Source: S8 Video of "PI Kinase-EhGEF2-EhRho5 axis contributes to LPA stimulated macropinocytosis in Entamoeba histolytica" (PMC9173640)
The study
The authors examine whether and how the Rho GTPase EhRho5 takes part in macropinocytosis (bulk fluid uptake) in trophozoites of this parasitic amoeba, with and without the serum lipid LPA, and test the role of PI kinases.

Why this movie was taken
It is a FRAP (photobleaching) experiment at the endomembrane. Live, serum-starved trophozoites express GFP-EhRho5 (shown in grey; brightness reports where the tagged GTPase is). All were pre-treated with LPA (15 µM, 15 min), then given DMSO (left, vehicle control) or wortmannin (right, 100 nM, 15 min), an inhibitor of PI3- and PI4-kinases. A round region is bleached with the laser and followed by confocal imaging, one image about every 1.6 s. The printed clock runs from 0 to 37 s. A yellow circle in each panel of the last frame probably marks the bleached region, but this is not stated. The length of the yellow scale bar is not given for the movie.

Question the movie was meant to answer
How does GFP-EhRho5 fluorescence at the endomembrane behave after bleaching in each of the two treatments?

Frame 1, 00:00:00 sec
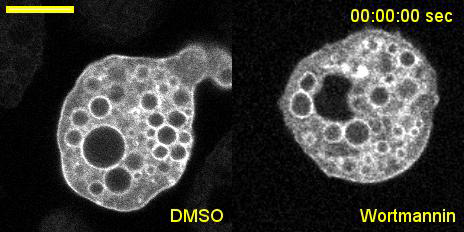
Entamoeba trophozoites drink their surroundings by macropinocytosis, so their cytoplasm is crowded with fluid-filled vacuoles bounded by membrane that is constantly traded with the cell surface. EhRho5 is a Rho-family switch. In other eukaryotes such GTPases attach to membranes through a lipid-modified tail, signal to actin and trafficking machinery when GTP-bound, and can be extracted into the cytosol by GDI proteins. Phosphoinositides made by PI kinases often help hold them on particular membranes.

FRAP asks how firmly EhRho5 is held: once the GFP in a patch is destroyed, signal can return only if unbleached molecules arrive, by lateral diffusion, exchange with cytosol or vesicle delivery. Wortmannin tests whether lipid kinase activity alters that supply.

Here EhRho5 already sits on endomembranes in both cells, outlining many vacuoles whose dark lumens exclude it, with a hazier pool between them that could be cytosol or unresolved small membranes. The control also has a thin, continuous surface rim; the wortmannin-treated cell is rounder, its rim looks less distinct, and bright clumps lie beside a large irregular vacuole. One cell per treatment cannot establish a drug effect. No bleached patch is evident, so this is probably the pre-bleach state.

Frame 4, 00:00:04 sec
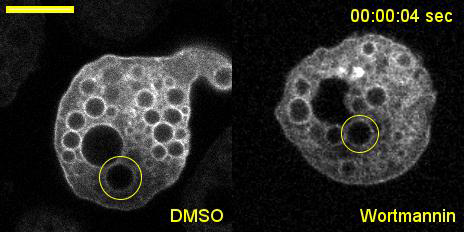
Mobile EhRho5 is already refilling the bleached region in both cells, starting with the pool between vacuoles. By 1 s the laser had destroyed the GFP around the entire circled vacuole and in much of the neighbouring cytoplasm, beyond the circle. The cost was felt cell-wide: the control lost about a quarter of its fluorescence and the wortmannin cell about a third, where even cytoplasm far from the bleach dimmed by about 25%. Soluble EhRho5 that diffused through the beam is the likeliest reason, with some stray bleaching.

Over the next three seconds the dark cytoplasm fills with haze, more evenly in the wortmannin cell, while the control keeps a gradient toward its bleached end. Such speed suggests that much of the haze is soluble or loosely bound, the cytosolic option left open earlier.

Each circled vacuole now has a faint, incomplete-looking rim. Because the whole vacuole was bleached, lateral diffusion around its own membrane cannot supply this; probably EhRho5 is binding from the cytosol, though small-vesicle fusion could contribute. The brightest distant vacuoles lost little rim signal at the bleach, so their membrane-bound EhRho5 was largely spared. The two cells no longer hold equal reserves, which any comparison must allow for.

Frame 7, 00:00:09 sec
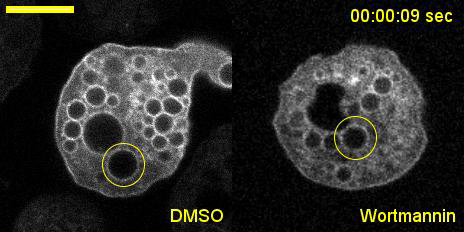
EhRho5 is reloading onto the bleached vacuoles themselves, so the membrane-bound pool exchanges within seconds. In both cells the faint, broken rim of the circled vacuole has become a nearly continuous ring, distinct from the haze around it. It brightens around the circumference rather than spreading from one point, and no resolvable vesicle fuses with it. This strengthens the case for binding from the cytosol, although small vesicles could go unseen.

The control ring remains well below the bright rims of its distant neighbours, and the cytoplasm at the bleached end is still somewhat depleted, so limited local supply may be slowing its refilling. In the wortmannin cell the haze is almost even, and the ring looks closer to the other vacuoles' rims. That could mean faster exchange, but also a shallower bleach or a different cytosolic reserve.

The circle follows each drifting vacuole, so it tracks the organelle rather than a fixed spot. The wortmannin cell's fading clumps and changing vacuole outlines probably reflect movement through the focal plane.

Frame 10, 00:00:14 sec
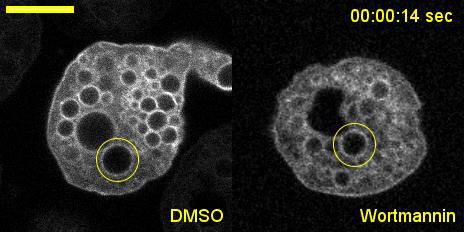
EhRho5 continues to build up on the bleached vacuoles, more gradually than in the first seconds. In the control, the circled ring and the haze just outside it are both still rising and keep roughly the contrast they have had since 4 s. Membrane loading therefore seems to keep pace with supply, and the slow step is probably refilling of the depleted cytoplasm at that end of the cell rather than binding itself. The control ring remains much dimmer than the rims of the clustered vacuoles farther from the bleach.

In the wortmannin cell, the ring is now among the clearest in the cell, so PI-kinase inhibition has clearly not stopped EhRho5 from reaching this membrane. Its prominence is partly a matter of focus: vacuoles that were crisply rimmed at 0 s have blurred while their lumens fill with haze, as expected if they are leaving the focal plane. Before the bleach, the circled vacuole's rim stood out from its surroundings equally well in the two cells, so nothing here suggests that less EhRho5 is held on membranes under wortmannin.

Control vacuoles shift and jostle as the cell moves, but none visibly fuses with the circled one, so resupply from the cytosol remains the likeliest route.

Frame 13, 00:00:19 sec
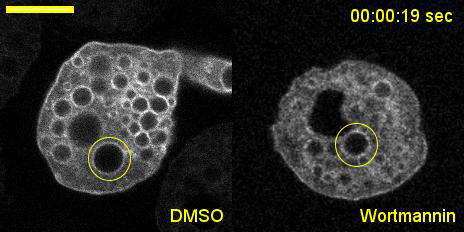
EhRho5 recovery now differs between the two bleached membranes. The wortmannin ring has stopped gaining, while the control ring still climbs by about 10% over these five seconds, becoming crisper and complete but short of the bright rims in the vacuole cluster. The wortmannin ring therefore seems to have reached a balance between binding and release sooner. That need not be a drug effect, since its cytoplasm refilled faster and more evenly.

Meanwhile, the control's distant rims keep dimming slowly. They were largely spared by the bleach and one well-focused vacuole has lost about a fifth of its rim signal since 1 s, although the cell as a whole has lost only about 5%. This probably shows exchange from the other side: distant membranes trade fluorescent EhRho5 for bleached molecules, although slight focal drift could contribute.

The control trophozoite is also moving away from a lobe joined to it by a neck. At 14 s cytoplasmic haze still runs through the upper neck with no membrane across it; by 17 to 19 s an EhRho5 rim crosses there and the neck blurs. This could be a continuous part of the cell leaving the focal plane or a true separation. Clustered vacuoles touch but stay separate.

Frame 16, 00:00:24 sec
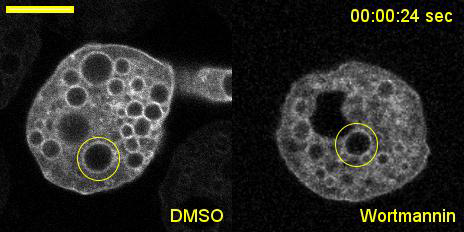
EhRho5 on the circled membranes now looks close to steady, with exchange probably near balance in both cells. The control ring makes a last small gain to about 22 s and then levels; the wortmannin ring stays flat.

In the control, a large vacuole far from the bleach turns from a blurred disc into a sharply rimmed one, most likely as its midsection enters the focal plane. It makes a fairer reference than the cluster, where touching vacuoles place two EhRho5-bearing membranes side by side and so look especially bright. Against it, the circled ring reaches roughly nine-tenths of the signal, so its shortfall looks smaller than the cluster implied.

The control trophozoite keeps moving and rounds up beside the tapering lobe. EhRho5 now marks an unbroken surface membrane there, but a dim, blurred band still spans the gap and is no wider than the lobe. That band, and the open neck seen at 14 s, favour one cell joined by a bridge above or below the focal plane, although a separate cell touching it remains possible. In the wortmannin cell, several small vacuoles gain clearer rims, probably also through focal movement, so EhRho5 still occupies other endomembranes under the inhibitor.

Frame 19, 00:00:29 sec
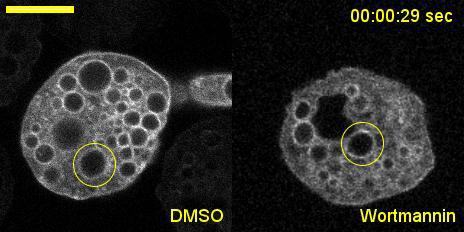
The vacuole membranes of the wortmannin-treated cell clearly hold EhRho5, so blocking PI kinases has not stripped it from them. Two vacuoles between the large irregular vacuole and the cell edge, blurred at 24 s, gain crisp bright rims within about three seconds, and a small ringed vacuole appears on the large one's far side. Their interiors darken as their rims sharpen, and two sharply rimmed vacuoles occupied the same place at 0 s, so they are probably returning to the focal plane rather than suddenly recruiting EhRho5. The circled ring, sharp and fairly bright, is within about a tenth of these better references, as expected if bleached and unbleached membranes have nearly evened out.

In the control, the circled ring softens as its dark lumen shrinks in section and becomes hazier. Its rim signal barely changes, so this is more likely focal drift than EhRho5 loss. Clustered vacuoles press into straight shared borders without visible fusion. The trailing lobe now has a clearer rimmed end toward the main cell, yet the faint band still crosses the gap, so an out-of-focus bridge remains a fair reading.

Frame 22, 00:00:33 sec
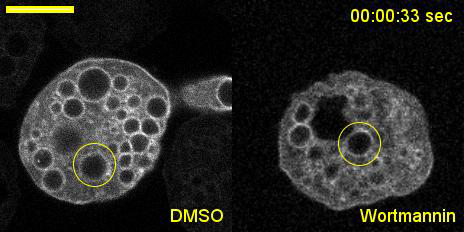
EhRho5 on the circled membranes remains close to steady, with no new phase of recovery in either cell. The wortmannin ring stays complete and sharp while several small vacuoles around it lose their rims, including the one that had appeared on the far side of the large vacuole. They blur as they fade, so they are probably leaving focus rather than shedding EhRho5. The large irregular vacuole still lacks the distinct rim of its round neighbours; it may differ in membrane identity, or its wall may be cut obliquely.

In the control, the circled ring stays soft. A nearby vacuole at the same end sharpens into a complete rim, probably by focus. It looks crisper, but its rim is no brighter than the circled ring, which is merely set in brighter haze. Near the bleach, then, no shortfall is left to see, though this vacuole may itself have lost EhRho5 to the laser. A small bright speck becomes clear inside another vacuole and stays there for the last two images, possibly an internal vesicle or membrane fold.

The trailing lobe blurs, then returns tapered with an EhRho5-rimmed vacuole, so its changing end shape partly reflects focus.

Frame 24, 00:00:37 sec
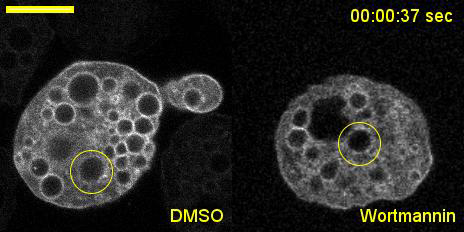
EhRho5 ends the series re-established on both bleached vacuoles, with no further gain. The control ring stays soft and slightly dimmer as its lumen hazes over, and the wortmannin ring blurs slightly while small vacuoles around it regain their rims, as focus would explain. So EhRho5 on these membranes is dynamic, probably exchanging with the cytosol, and wortmannin neither strips it off nor visibly blocks its return. A modest change in rate or mobile fraction would need corrected curves from many cells. The speck inside the control vacuole is still there after about five seconds and moves with it, so it belongs to that vacuole's contents or wall rather than being noise.

The larger event is beside the control. The EhRho5-rimmed lobe shifts toward the main trophozoite faster than that cell moves away, apparently carrying its vacuole along and bringing a closed, rounded far end into view. A small lobe drawn in this way, after a neck that was open at 14 s, is best explained as a trailing part of the same cell retracting through a bridge outside the focal plane. The main cell's rim still appears to run across the junction, so continuity remains unproven and a small separate cell is not excluded.

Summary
Trophozoites fill with vacuoles as they take in fluid, and EhRho5 marks these membranes and the cell surface while a hazier pool lies between them. At 0 s it outlines vacuoles in both cells. By 1 s the bleach had removed signal from one vacuole per cell and much nearby cytoplasm, costing the control about a quarter and the wortmannin cell about a third of its fluorescence. Haze refilled quickly by 4 s, and by 9 s each bleached vacuole had a nearly continuous EhRho5 ring. The wortmannin ring levelled by about 14 s, the control ring by about 22 s. Because the whole vacuole was bleached, new EhRho5 had to come from elsewhere. Each ring brightened all round, largely in step with its surrounding haze and without visible fusion, so binding from the cytosol is likeliest, with cytosolic supply probably setting the pace; unresolved vesicles are possible. Distant control rims dimmed meanwhile, as expected if they traded fluorescent for bleached molecules. The control trophozoite also moved, and an EhRho5-rimmed lobe drew toward it. Focal drift altered many rims.

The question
EhRho5 returned to the bleached endomembrane in both treatments, within seconds. The movie answers partly. The 1, 4 and 9 s frames show loss and rapid return; 14 to 37 s show levelling. Half of the return took about 2.5 s under wortmannin and 4 to 5 s in the control. This is one cell each, and two drug-free cells in the study's companion endomembrane movie took roughly 3 to 5 s, so bleach size, position and cytosolic reserve could explain it. The rings ended at about 55% (wortmannin) and 64% (control) of their starting signal, close to what the fluorescence left in each cell allows. Wortmannin, at this dose and added after LPA, therefore did not visibly prevent or slow EhRho5 exchange. Whether it changes rate or mobile fraction needs corrected curves from many cells. Initial recruitment by LPA is not tested here.

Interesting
First, the large irregular vacuole in the wortmannin cell never shows a distinct EhRho5 rim, whereas the control's largest vacuole has one at 0 s. It could be a compartment of different identity or maturity, or a drug-altered one. Confidence is low, since its wall may be cut obliquely. Z-stacks with fluid-pulse and lysosomal markers, in many cells with and without wortmannin, would test this.

Second, control vacuoles remain pressed together with straight borders, yet none visibly fuses in 37 s. They may be tethered and awaiting a fusion signal, or merely crowded. The contact is clear, its cause uncertain. Two differently coloured dextran pulses and longer imaging would reveal tethering or content mixing.

Third, the lobe beside the control shifts toward it by 37 s, after a neck with no crossing membrane until about 16 s. It is probably a retracting trailing part, but could be a division partner or a separate cell. In this species some dividing halves do draw back together: 8 of 40 recorded divisions ended with the bridge contracting and the halves fusing (PMC2659751). Volume imaging and photoactivating a cytosolic protein in one body would test for a bridge.

